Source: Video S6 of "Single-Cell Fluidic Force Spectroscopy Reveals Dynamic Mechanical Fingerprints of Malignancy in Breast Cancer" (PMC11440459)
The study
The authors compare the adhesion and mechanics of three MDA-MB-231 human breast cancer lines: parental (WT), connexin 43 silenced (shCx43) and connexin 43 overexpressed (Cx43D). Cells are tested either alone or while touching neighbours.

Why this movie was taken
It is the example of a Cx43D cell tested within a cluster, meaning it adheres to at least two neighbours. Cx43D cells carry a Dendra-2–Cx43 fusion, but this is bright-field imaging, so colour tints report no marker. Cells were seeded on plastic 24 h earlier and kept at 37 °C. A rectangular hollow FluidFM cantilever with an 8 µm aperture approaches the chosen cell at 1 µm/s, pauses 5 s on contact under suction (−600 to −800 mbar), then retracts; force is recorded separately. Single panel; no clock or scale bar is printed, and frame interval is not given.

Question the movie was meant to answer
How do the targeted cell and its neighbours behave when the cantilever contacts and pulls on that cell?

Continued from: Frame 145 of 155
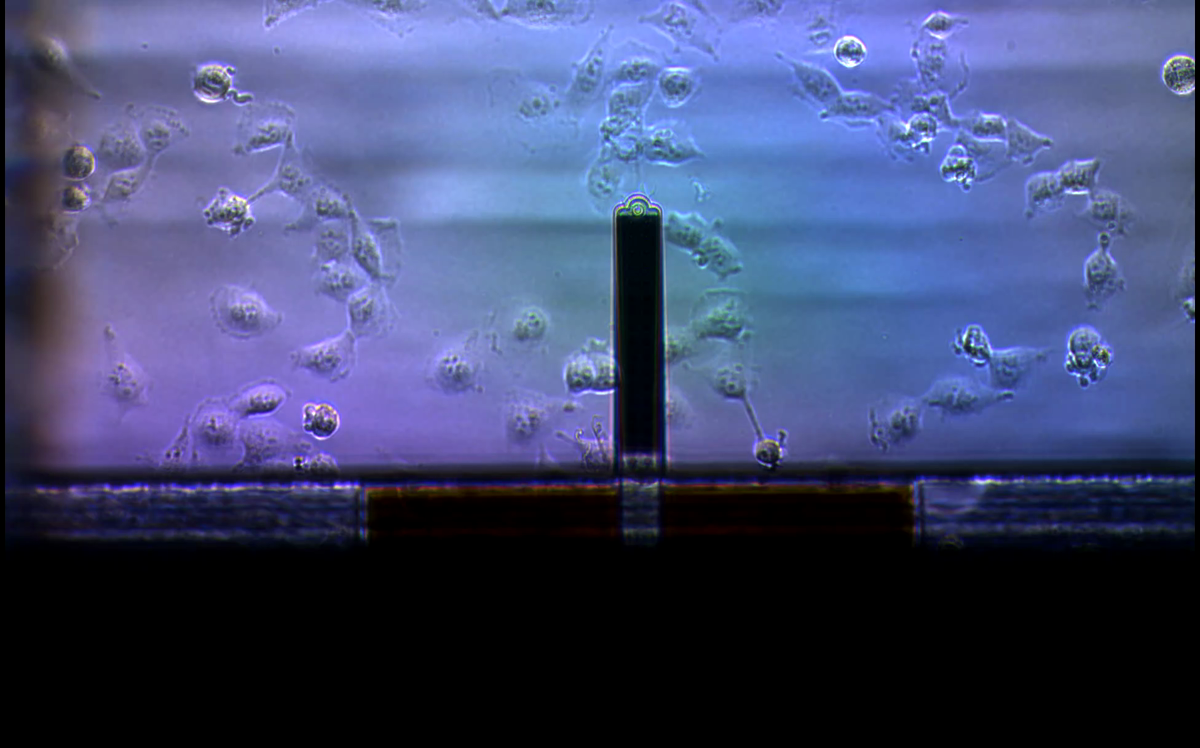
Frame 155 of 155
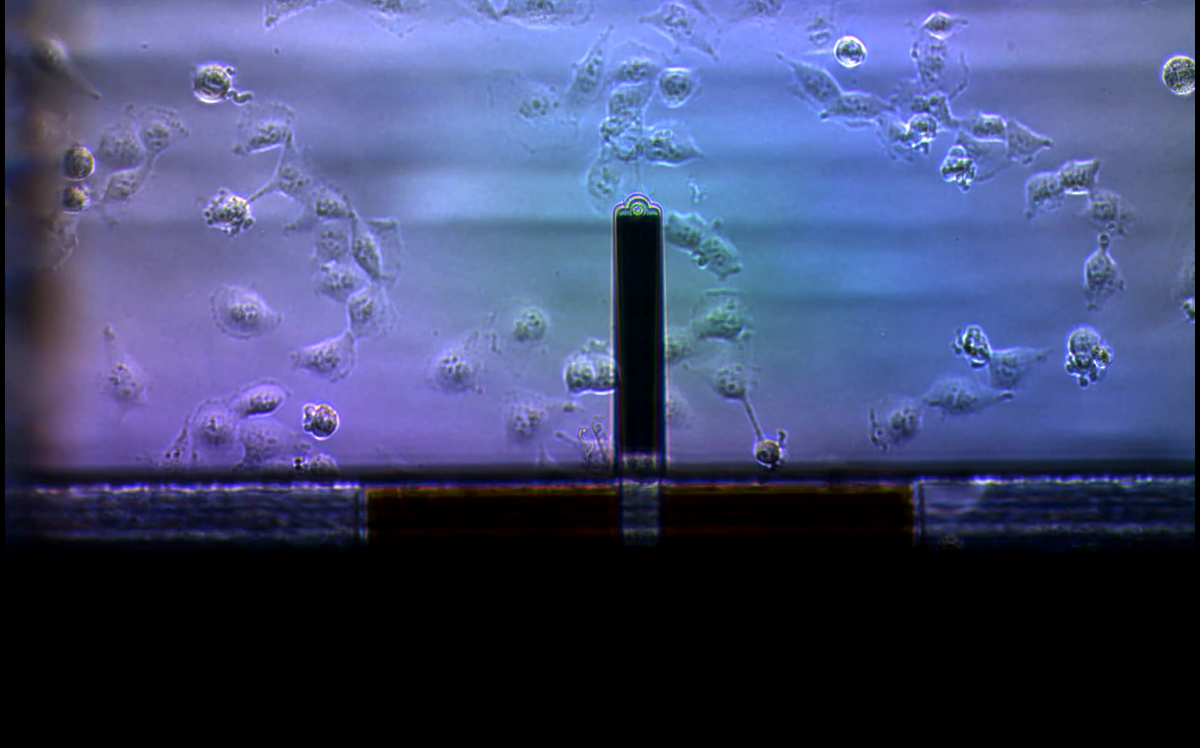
The spread cells stay at rest to the end of the movie, with outlines, contacts and spacing unchanged over this interval. The file of cells, the tapered neighbour and the process bridging to the knobbly cell neither retract nor recoil, so the pull has left no visible delayed response. Without a frame interval, this cannot exclude slower actomyosin remodelling or changes in junctions.

A faint, straight line runs from the cells just beyond the tip toward the aperture. It has the same place and length relative to the tapered cell as a thin process present in the first frame, so it is an old process or retraction fibre on the plastic, not a tether made by the pull. The spiky strands at the tip are different: they have stayed with the probe while the plastic moved.

Overall, the visible neighbours kept their substrate anchorage and were not dragged along, while the target's body is missing from its place. It has probably detached, but whether whole or torn stays hidden under the cantilever, as does any contribution from Cx43; the separately recorded force curve is needed for the adhesion strength.

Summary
MDA-MB-231 cells hold their positions through integrin anchors to plastic and contacts with neighbours, both linked to actomyosin; overexpressed Cx43 could strengthen those contacts. No clock is printed, so times are frame numbers. The cells rested until 33, when the stage began carrying a cluster under the probe (33–37). The aperture settled over a small granular cell between a round, an upper and a tapered neighbour, and the probe's presumed approach and hold lasted to about 97. A process at the target's margin swelled into a refractile knob, mostly at 82–90. At about 98–112 the probe lifted. The knob was drawn under the cantilever (101–109), and a strand between the lower neighbour's granular junction and the cells under the probe straightened at 98–101, then slackened in one frame step.

Stage moves at 129–139 took the cluster away from the tip, and 144–145 brought it partly back. By 131 the target's site held no granular body, only a thin pale sheet. Strands running from the junction to the tip at 131–135 ended freely on the probe by 137, and spiky strands stayed there to the end. The target therefore probably detached. The refractile fragment drifted in from outside and moved about half as far as the plastic, so it is probably loose debris.

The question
The movie answers much of it. The targeted cell is probably pulled off: its marginal knob follows the lift, its body is missing from 131, and strands remain on the probe. The cantilever hides the body itself, so whole detachment and tearing cannot be separated. The neighbours stay anchored. During the hold and lift, the visible bodies of the lower and tapered cells move by no more than about 1% of a cell length, and afterwards the neighbours keep their spacing without visible slow recoil. Load does seem to reach a contact briefly, because one strand tightens and slackens, and thin links persist after the body has lifted. Thus the links fail or slip before the neighbours' substrate anchors do.

This alone does not mean weak junctions. In other FluidFM work, intercellular adhesion was obtained by comparing forces from cells in monolayer and individual cells: it was negligible in L929 fibroblasts but strong in umbilical artery endothelial cells (PMC5385528). Any Cx43 contribution needs the matching force curves for single and clustered WT, shCx43 and Cx43D cells.

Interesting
1. Strands joined the granular junction to the tip at 131–135 and stayed on the probe after 137. They could be retraction fibres or membrane tethers, so the last stage of separation may involve membrane extrusion rather than junction rupture alone. Confidence is fairly high that the probe holds them, moderate for their identity. The faint straight line beside the cluster is not one of them, because it is present in frame 1. A membrane dye, side-view imaging and Dendra-2–Cx43 fluorescence during retraction would test this.

2. The target's margin swelled before the lift. Pressure from the probe could have inflated a bleb, or a process could have lost its grip and rounded up. The change is clear, its cause uncertain; the untouched knobbly cell also grew new blebs during the movie, so spontaneous blebbing remains possible. Membrane and actin labels, with contact made at different forces and with suction off, would separate these.

3. A small round cell is joined to a spread cell by a long, straight process (137, 155). It could be a late cytokinetic bridge, a tunnelling nanotube or a retraction fibre. Tubulin, actin and midbody staining, with dye transfer, would separate these.

4. One round cell keeps a central band from frame 1 to at least 135, possibly a metaphase plate. Confidence is low to moderate. In HeLa cells measured by FluidFM, maximal adhesion force did not differ between cell-cycle phases, but mitotic and early G1 cells had smaller area, higher force per area and shorter detachment distances (PMC9095720). Cell-cycle stage could therefore alter the shape of these force curves more than their peak; a live DNA dye before each measurement would test this.

